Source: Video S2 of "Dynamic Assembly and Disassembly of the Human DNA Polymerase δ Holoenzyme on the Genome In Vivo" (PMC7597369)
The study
The authors track single fluorescent molecules in living LOX human melanoma cells to study how Pol δ and PCNA interact with the genome and with each other. The cells carry doxycycline-inducible SNAP-tagged Pol δ catalytic subunit (p125) and Halo-tagged PCNA.

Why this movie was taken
Videos S1 and S2 are cited together for two-colour imaging of cells with wild-type (catalytically active) SNAP-Pol δ and Halo-PCNA. The file shows one greyscale panel, probably one of the two channels; which one is not stated (SNAP-Pol δ labelled with SNAP-Cell 647-SiR, or Halo-PCNA labelled with JF549). Labelling is sparse. With 500 ms exposures, chromatin-bound molecules appear as sharp spots and fast-diffusing ones as blur. Only nuclei with punctate PCNA, taken as S phase, were imaged, at room temperature, under continuous laser illumination with a thin inclined light sheet (HILO). Channels alternated, giving 0.75 Hz per channel. The printed clock runs from 0 to 160 s. No scale bar is visible in the frames supplied.

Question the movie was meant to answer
Where in the nucleus do single labelled molecules appear as sharp spots, and how long does each stay?

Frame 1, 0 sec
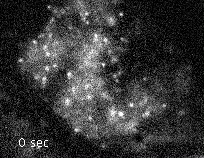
This cell, selected as being in S phase, is copying its DNA. In human cells generally, the clamp loader RFC closes the ring-shaped PCNA trimer around primer-template junctions, and PCNA tethers Pol δ while its p125 subunit extends DNA, mainly Okazaki fragments on the lagging strand. Each fragment needs a new priming and clamp-loading event, so the open question is whether the polymerase and clamp stay on chromatin through many fragments or are exchanged often. The movie probes this by timing how long single tagged molecules remain in place; which of the two proteins is shown here is not stated.

At the start, the labelled protein appears to exist in two pools. Dozens of compact spots mark molecules held nearly still for the 500 ms exposure, probably on chromatin, while the haze between them fits molecules diffusing too fast to localise, plus some out-of-focus signal. The spots are scattered through the nucleus and near its apparent edge, some close together, as expected if replication is active at many sites. Darker areas within the haze could be nucleoli or folds of the nucleus. The brightest spots may hold more than one fluorophore. One frame cannot separate a brief encounter from stable binding, nor prove that a spot is synthesising DNA.

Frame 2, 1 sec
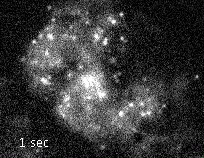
Some of the labelled molecules stay bound while others change place or state within about a second, so more than one kind of behaviour is already visible. Many spots, including several along the upper edge and in the lower lobe of the hazy region, reappear at the same positions, as expected for protein held on slowly moving chromatin. Other spots vanish, such as those at the left and lower-left margins and one near the centre. These molecules could have dissociated, but bleaching, blinking or a shift out of the thin light sheet would look the same.

The haze redistributes, with a broad bright patch appearing near the centre where there was weaker signal. It is too wide and blurred for one bound molecule, so it probably reflects mobile or out-of-focus molecules crossing during the exposure rather than a new replication focus. Because parts of the haze rearrange this fast, not all the earlier dark gaps can be nucleoli or nuclear folds; some probably reflect chance sampling of few mobile molecules.

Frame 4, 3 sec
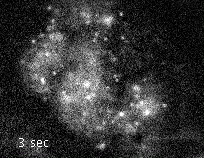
The longer-bound pool is now separating from the mobile one. Single spots at the nucleus's apparent upper and left margins, a close pair in the dim region between the lobes and a bright spot at the inner side of the lower lobe hold position throughout. These are probably the same molecules held on chromatin for at least about two seconds, longer than diffusion alone would allow.

The broad central patch, by contrast, spreads and dims within the next second, which supports the earlier reading of mobile or out-of-focus protein rather than a replication focus. One isolated spot far beyond the lower lobe is lost by 2 sec. Two bright neighbours in the upper nucleus weaken in turn, leaving only faint signals at 3 sec. They may have contained several fluorophores that unbound or bleached separately, or have moved partly out of the light sheet. Bleaching cannot explain the renewed blurred signal in the lower lobe, where mobile molecules probably crossed or entered focus.

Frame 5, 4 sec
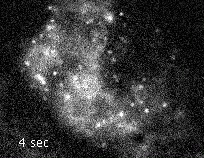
Bound and mobile molecules now separate clearly in the right-hand part of the lower nucleus. The haze there largely clears within a second, but the bright spot inside it and a fainter neighbour stay in place and stand out more sharply. This fits mobile protein diffusing away or out of focus while other molecules remain held, probably on chromatin. Haze also strengthens again near the centre, so mobile protein keeps redistributing there.

Several other spots hold position, including the bright one at the inner side of the lower lobe, now for at least about three seconds. Both members of the close pair between the lobes also stay in place without a clear loss of brightness, so these two molecules remain held. Spots sharpen at the left margin and lower edge, where molecules may have bound, returned to focus or recovered from blinking. One left-side spot becomes elongated, probably because a second molecule lies beside it or one moved during the exposure.

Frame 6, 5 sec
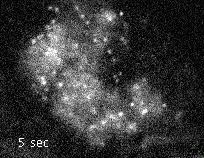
Mobile protein keeps exchanging through the illuminated slice while a subset of molecules stays held. Haze returns to the right-hand part of the lower nucleus after clearing a second earlier, and the bright central patch fades as signal strengthens toward the left. Such quick, reversible changes fit diffusion or movement through focus, not assembly and loss of replication sites. Spots at the upper margin and the inner side of the lower lobe remain in place, the latter now for at least about four seconds, so those molecules are probably bound to chromatin.

The elongated left-side spot loses its outer end but keeps its inner end, consistent with two molecules, one of which unbound, moved, bleached or blinked. Nearby, an isolated bright spot nearly disappears as another brightens below it. That second site was already faintly visible, so a simple hop between them is unlikely; new binding, blinking or refocusing are all possible.

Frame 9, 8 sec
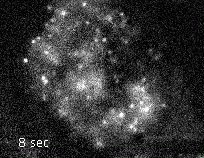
Bound molecules turn over one at a time while their neighbours stay put. A sharp spot just inside the left margin is still bright at 6 sec and gone at 7 sec, although the close pair beside it stays in place and is resolved as two spots by 8 sec. A shared focus shift is therefore unlikely. One fluorophore probably left chromatin, bleached or blinked, and the sudden loss alone cannot say which.

At the outermost left margin the reverse happens: a bright compact spot, absent at 6 sec, appears at 7 sec and stays at 8 sec. Another does the same near the top of the nucleus. These could be molecules binding from the mobile pool, but recovery from blinking or local entry into focus remains possible.

The bright spot at the inner side of the lower lobe has now held for at least about seven seconds, so residence times probably vary widely. Haze moves from the upper left toward the centre and lower right, again fitting mobile or out-of-focus protein.

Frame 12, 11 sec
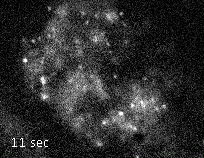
The bound pool now shows very different dwell times. The bright spot at the inner side of the lower lobe has held for at least about ten seconds, and the one at the outermost left margin, which appeared at 7 sec, for at least about four. The other arrival of 7 sec, near the top of the nucleus, is gone by 9 sec, and a spot at the lower-left edge is sharp only at 10 sec. Those brief visits fit transient binding or slow diffusion, although bleaching, blinking or focus could also end them. In the dim region between the lobes, one member of the close pair present from the first frame is lost at 9 sec while its partner stays, so a focus shift of that area is unlikely.

The close left-side pair stays in place but blurs into one elongated signal, perhaps through small chromatin movements. Just below, a faint site brightens by 11 sec, where a second molecule may have bound or the first refocused. A spot between the lobes' inner edges and the lower margin fades at 10 sec and returns at 11 sec, showing that a one-frame loss need not mean dissociation.

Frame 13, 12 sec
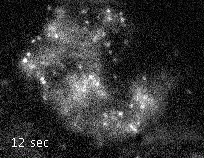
Bound molecules keep turning over singly, even at neighbouring sites. The outermost left spot has now held for at least about five seconds, and a second compact spot appears right beside it. The first spot has not moved, so the newcomer is a separate molecule that probably bound nearby, refocused or recovered from blinking. Another spot sharpens in the upper-left haze.

The close left-side pair separates into two spots again, so its blurring at 11 sec was temporary and did not mark the loss of either molecule. The site just below, which brightened at 11 sec, is already much fainter. It therefore looks like a brief visit or a blink rather than stable binding, although a local focus change could do the same. A spot at the right edge of the lower lobe is also lost.

Mobile or out-of-focus protein again strengthens the central haze. The spot at the inner side of the lower lobe persists, though dimmer, after at least about eleven seconds.

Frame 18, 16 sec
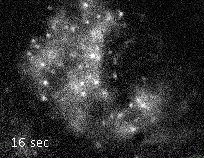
Bound molecules keep exchanging singly, and one visit now has both ends. The outermost left spot, which arrived at 7 sec, is still sharp at 14 sec and gone by 15 sec, so it was held for about seven seconds. Its nearest neighbour, which arrived at 12 sec, dims but stays, which makes a large local focus shift less likely; the fluorophore probably unbound, bleached or blinked.

Other molecules probably bind from the mobile pool, or refocus. One spot sharpens along the inner border of the upper nucleus at 13 sec and another inside the left margin at 14 sec, and both remain at 16 sec. Two emptied sites also light up again. The one near the top of the nucleus, dark since 9 sec, is occupied from 13 sec close to its old position, and the one at the right edge of the lower lobe, lost at 12 sec, returns at 14 to 15 sec. Rebinding, blinking or refocusing could explain these returns.

The close left-side pair has become one compact spot, so one molecule may have left or gone dark. Haze has thinned between the lobes while strengthening along the upper nucleus's inner border, as mobile protein redistributes.

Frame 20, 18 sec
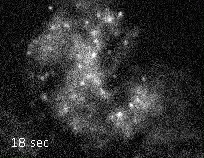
Both stable holding and turnover continue, now side by side along the inner border of the upper nucleus. The bright spot there, probably the one that sharpened at 13 sec, stays put, so its molecule has likely been bound for at least about five seconds. A second spot sharpens just above it at 17 sec and remains at 18 sec, probably through new binding or refocusing. The spot at the inner side of the lower lobe also holds, while a neighbour toward the lower margin brightens.

Losses are less clear on the left. The spot inside the margin vanishes at 18 sec, the one below it dims, and the compact signal left from the close pair is replaced by a weaker spot slightly higher, with a faint companion. Local chromatin motion or exchange of molecules could explain that shift. Because several neighbours weaken together as the haze clears, a local focus change is as plausible as separate unbinding. The bright spot at the top of the nucleus is lost by 17 sec.

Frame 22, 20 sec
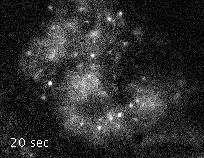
Long-held molecules stay in place while exchange continues around them. The left side of the nucleus shows the clearest turnover. A compact spot appears at 19 sec beside the weaker one left from the close pair, then brightens at 20 sec as its neighbour disappears. Both are visible together at 19 sec, so one molecule did not simply hop between the sites. A new molecule probably bound, refocused or left a dark state, while the other dissociated, bleached or blinked. The spot just below stays put, which argues against a focus loss shared by the whole area.

On the inner border of the upper nucleus, the bright spot has held for about seven seconds and sharpens as haze clears around it. The one just above, which arrived at 17 sec, fades by 20 sec, suggesting a briefer visit. In the lower lobe, the inner-side spot and its neighbour persist, and other spots brighten toward the lower margin. Two spots within the right-hand haze show only at 19 sec, too briefly to establish stable binding.

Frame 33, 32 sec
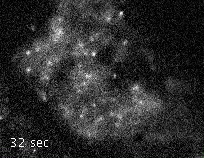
The bound pool now spans visits of a few seconds to more than thirty. The outermost molecule at the top of the nucleus and the one in the dim gap between the lobes, which survived its partner's loss at 9 sec, have stayed at their sites since the first frame, about thirty-two seconds. The molecule on the inner border of the upper nucleus is still sharp at 32 sec, so the same one has probably been held since 13 sec. The left-margin molecule that arrived at 12 sec is also still there.

By contrast, the bright arrival of 19 sec on the left is compact at 22 sec but gone by 23 sec. The inner-side spot of the lower lobe, followed from the first frame for about twenty-two seconds, is lost into haze at almost the same time. In the centre, a spot clear by 25 sec lasts to about 31 sec and is gone at 32 sec. Because the other spots stay sharp, a whole-nucleus focus change is unlikely, but unbinding, bleaching and local focus drift remain possible.

Below the held left-margin molecule, blurred signal becomes compact by 32 sec, perhaps as a molecule settles or refocuses.

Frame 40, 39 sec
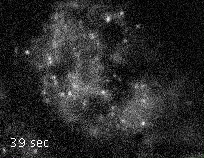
One long-held molecule, on the inner border of the upper nucleus, leaves its bound, visible state. It is still sharp at 34 sec and gone by 35 to 36 sec, after about twenty-one seconds in place. Other spots at the top of the nucleus, the left margin and the dim gap between the lobes stay put; the outermost top molecule and the gap molecule have now probably been held for the full thirty-nine seconds. A whole-nucleus focus shift is therefore unlikely, but unbinding and bleaching still look the same.

At the left margin, the compact spot of 32 sec was not stable settling: it blurs by 33 sec, and a separate site slightly above it holds a molecule from 34 to 37 sec before losing it. Above both, the molecule that arrived at 12 sec remains sharp.

Two bright, irregular patches on the left and near the centre appear only at 38 sec, probably slowly moving or clustered molecules rather than stable replication sites. In the lower lobe, a right-hand spot persists but dims by 39 sec, while one below it fades and recovers in place, which shows that dimming alone does not mean release.

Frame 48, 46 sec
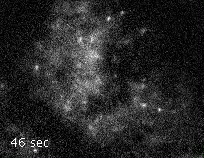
Long-held and short-lived molecules now sit in different parts of the nucleus, with most losses on the left. The left-margin molecule that arrived at 12 sec stays fixed and sharp until 42 sec, is faint at 43 sec and gone by 44 sec, giving a visit of about thirty-one seconds with both ends seen. Another appears at a separate site below it and sharpens by 46 sec. Further inside, two neighbouring spots are present at 41 sec but not at 42 sec. A molecule just below them goes dark at 42 sec, returns at almost the same place at 43 sec and is then lost, so blinking or local defocus interrupts some visits.

The two molecules at the top persist throughout, and the faint one in the gap has probably been held for all forty-six seconds, so the whole nucleus has not left focus. In the lower lobe, a spot stays sharp from 40 sec but shifts slightly, probably through chromatin motion or replacement. One neighbour is clear mainly at 43 sec, and another appears at the lobe's right edge at 46 sec. Haze gathers along the upper nucleus's inner border as mobile protein redistributes.

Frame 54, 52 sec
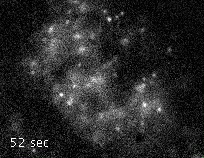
Molecules continue to arrive and leave beside others held much longer. The pair at the top stays put, and the inner member brightens sharply at 50 sec before returning to a modest signal. A second molecule may have joined it briefly, or it moved through better focus. By 52 sec two further spots sharpen beside this pair, probably newly bound or refocused. The faint gap molecule and the outermost top molecule have now been detectable since the first frame, about fifty-two seconds.

The spot that sharpened at the left margin at 46 sec is gone by 47 sec, so it was a brief visit or dark-state switch. Toward the lower-left edge, a molecule appears at 50 sec and stays through 52 sec. In the upper nucleus, soft patches present only at 52 sec look more like slowly moving molecules than settled ones.

The two right-hand lower-lobe molecules hold position while brightness alternates, so dimming again does not mean release. A steady spot beyond the nucleus's apparent lower-left edge warns that persistence alone does not prove chromatin binding.

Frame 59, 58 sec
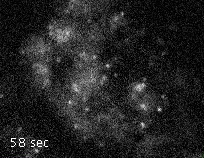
One of the two long-held molecules at the top of the nucleus ends its visible visit, while its neighbour stays. The inner member, sharp in place since about 20 sec, is still bright at 56 sec and gone by 57 sec, a visit of about thirty-six seconds; only a blurred patch lies there at 58 sec. Since the outer member remains, now for fifty-eight seconds, a local focus loss is less likely than unbinding, bleaching or blinking.

The lower-left molecule that appeared at 50 sec fades at 53 sec and is gone by about 54 to 56 sec, so it stayed only a few seconds. The faint gap molecule is still detectable at the site it has held since the first frame. Just above it, a spot becomes prominent by 56 sec and stays with small shifts, perhaps newly bound or refocused.

In the lower lobe, the right-hand molecule holds while its partner dims at 56 sec and recovers; a faint site below sharpens. The soft upper patches of 52 sec have already dispersed by 53 sec, supporting mobile protein, and a similar patch forms nearby at 58 sec.

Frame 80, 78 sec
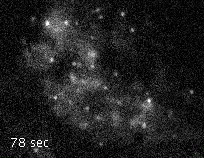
Several molecules now show long residence while exchange continues around them. In the right-hand lower lobe, the right-edge molecule of 46 sec is last clear at 60 sec and gone by 62 sec, but another at a separate site arrives at 62 sec and is still sharp at 78 sec, so it was probably bound for about sixteen seconds so far. The other right-hand molecule, followed since about 40 sec, lasts to 72 sec and is lost at 73 sec, after about thirty-two seconds. A neighbour above them is bright only from about 62 to 66 sec. The gap molecule and the outermost top molecule stay detectable at the sites they have held since the first frame, although the top one dims between about 65 and 72 sec and then recovers.

Close to the inner top site vacated at 57 sec, a compact spot is present from about 60 to 72 sec. It lies slightly to one side, so a second molecule probably bound there, although recovery of the first cannot be excluded.

Mobile haze floods the centre at 65 sec, then thins into patches. Sharp spots settle at the upper left from 62 sec, at the top from 69 sec and on the left by about 73 sec, and all are still present at 78 sec, probably after binding or refocusing.

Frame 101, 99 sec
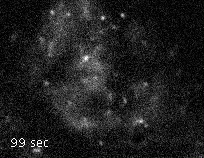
Exchange continues around a small set of long-held molecules. The outermost spot at the top of the nucleus is present in every frame and has now probably been held for about ninety-nine seconds. A pair in the right-hand lower lobe stays near the same places from about 79 to 99 sec, although a quick replacement could be missed. A spot at the lower-left edge, in place since about 75 sec, lasts to 94 sec and is gone by 95 to 96 sec. Above the right-hand pair, the molecule that arrived at 62 sec dims, brightens at 90 sec and is lost at 93 sec, giving a visit of about thirty seconds with both ends seen.

In the centre, several close spots at 86 sec give way to one that holds from 88 to 99 sec. At 90 sec it lies beside another, so these are separate molecules, suggesting local turnover, perhaps at clustered replication sites. The gap molecule of the first frame is barely detectable by 99 sec.

New molecules settle at the inner edge of the lower lobe and at the upper left at 89 sec, and at the lobe's upper edge at 91 sec, and all three remain at 99 sec. An irregular patch on the left at 90 sec disperses by 93 sec. With haze and new spots still appearing, bleaching has not exhausted the mobile labelled pool.

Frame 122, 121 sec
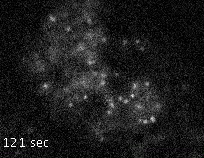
The longest-held molecule at the top of the nucleus is lost while sites in the right-hand lower lobe stay occupied. The outermost top spot, present in every frame since the start, is sharp at 102 sec and gone at 103 sec, after at least about 102 seconds. Its neighbour, in place since about 69 sec, is bright at 103 sec and gone at 104 sec. Spots reappear close to the outer site briefly at 105 to 108 sec, so blinking or rebinding is possible as well as unbinding or bleaching. A third top spot, toward the upper left, stays from 89 to 120 sec, so the whole top has not emptied.

In the lobe, an upper spot and one on the inner edge are found at nearly the same places throughout, extending their occupancy to about thirty seconds. The bright lower site also recurs, though crowded neighbours make one molecule hard to follow. On the inner border of the central haze a molecule arrives at 101 sec and is still held at 121 sec. The central spot of 88 sec is gone by 103 sec.

Several extra spots crowd the right lobe at 103 sec and are mostly gone by 106 sec. By 118 sec another row lines its inner edge, and several remain at 121 sec. Molecules probably visit clustered binding sites repeatedly, perhaps at replication domains, though local refocusing could contribute. A brief upper-left cluster at 118 sec has largely dispersed by 121 sec.

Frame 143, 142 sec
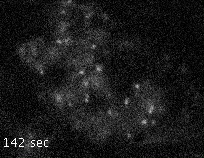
Two of the longest visits end while chromatin in the lower nucleus keeps holding other molecules. The molecule in the dim gap between the lobes, followed since the first frame, is last seen at 127 sec and gone at 128 sec, after about two minutes. The upper spot of the right-hand lobe, in place since 91 sec, is seen to 130 sec and lost at 131 sec. Neighbours stay each time, so unbinding or bleaching of single molecules is likelier than a focus change.

Beside the lobe, a dark round area that could be a nucleolus has held spots on its lobe-facing side and lower edge throughout, and another opposite from 124 sec. A second spot closes on the lobe-facing one by about 140 sec, so its identity is then uncertain. The pair at the lobe's lower right dims into haze at 136 to 137 sec and is back at nearly the same sites by 140 sec, so the gap need not mean release. At the lobe's upper inner edge, a site that flickers after 121 sec is steadily bright from 132 sec, perhaps through renewed binding.

The lower-left molecule lasts to 131 sec and is gone by 132 sec. A very bright spot beside a dark upper-left region stays only from 123 to 125 sec, while one in the upper nucleus arrives at 137 sec and remains. Mobile or out-of-focus protein floods the upper left at 127 sec and forms a central band at 137 sec that disperses by 142 sec, so it is not a fixed replication domain.

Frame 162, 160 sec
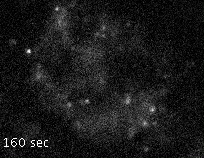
Chromatin in the lower nucleus keeps holding molecules to the end, while new visits still begin elsewhere. The spot on the lobe-facing side of the dark round area stays to 160 sec, so that site has been occupied since 89 sec, about seventy-one seconds, unless replacements were missed. The one opposite has been there since 124 sec. The spot at the dark area's lower edge, followed since about 80 sec, lasts to 159 sec and is lost only in the last frame. One of the lower-right pair also recurs at its site, though dim at 148 and 152 sec, and a spot inside the lower-left nucleus is held throughout.

The upper inner-edge spot, steady since 132 sec, stays bright, broadens into a doublet at 151 to 152 sec and is gone at 153 sec. A second molecule may have bound beside it before both unbound, bleached or lost focus.

In the centre, a bright spot appears only at 145 sec. Turnover is not always fast in the upper nucleus, where the molecule that arrived at 137 sec stays to 156 sec and another lasts from about 153 to 157 sec. At 155 sec a molecule arrives at the left margin and stays, as bright as any in the frame. New arrivals this late suggest bleaching has not exhausted the labelled pool.

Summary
This cell, chosen as being in S phase, holds a tagged replication protein (Pol δ or PCNA, not stated which) that behaves as two pools. Molecules that keep position appear as sharp spots, probably on chromatin, where PCNA is known to tether Pol δ to newly primed DNA. Mobile or out-of-focus molecules make a haze that redistributes within one or two seconds, for example clearing and refilling the right-hand lower lobe at 4 to 5 sec. Individual spots came and went while neighbours stayed. Some left within seconds, such as the left-margin molecule of 7 to 14 sec, and others stayed for half a minute, such as the one that replaced it nearby from 12 to 43 sec. Two sites visible from the first frame lasted far longer, one at the top of the nucleus to 102 sec and one in the dim gap between the lobes to 127 sec. Occupied sites in the lower nucleus remained to 160 sec. By the end the haze had fallen to about a third and clear spots from roughly 34 to 8 per frame, probably through bleaching, yet new spots still appeared, as at 155 sec, so a labelled mobile pool remained.

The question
The movie answers this partly. Sharp spots appeared throughout the nuclear area, including its edge, interior and lower lobe (0, 8, 20, 58 and 160 sec). Visible visits ranged from one frame to about two minutes. Clear single visits with both ends seen lasted about 7 sec (7 to 14 sec), 21 sec (13 to 34 sec) and 30 sec (12 to 43, 62 to 92 and 89 to 120 sec). The longest, already present at the start, were followed for 102 and 127 sec. A site at the inner edge of the lower lobe was occupied from 89 sec to the end. Replacement between frames may have been missed. True residence cannot be read directly, because unbinding, bleaching, blinking and focus loss look alike, and no spot can be shown to be synthesising DNA.

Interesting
1. A few sites were occupied unusually long. The top-edge and gap spots stayed at their sites for 102 and 127 sec where haze is weak, but a site in the central haze also lasted from 0 to about 90 sec. They could be stable complexes, repeated binding, or dye stuck outside chromatin. In Video S1, which shows the same nucleus and is probably the other channel, a molecule sat within about one spot width of the top site from 63 to 76 sec, then left while this one stayed. That would fit a brief partner visit, but one coincidence proves little. Confidence is high for persistence, low for cause. Test: image a DNA stain alongside, with tag-only and dye-only controls, and count such coincidences against chance.

2. Visits clustered in the right-hand lower lobe, with extra spots at 103 and 118 sec. A replication domain may recapture molecules, though refocusing could contribute. Confidence is low. Test: overlay densely labelled PCNA foci or EdU, and compare arrival rates inside and outside them.

3. Haze often formed irregular patches, such as those on the left and near the centre at 38 sec, rather than filling the nucleus evenly. Mobile protein may be slowed or confined locally, or just sparse. Confidence is low. Test: track molecules with millisecond exposures and compare with free Halo or SNAP tag.

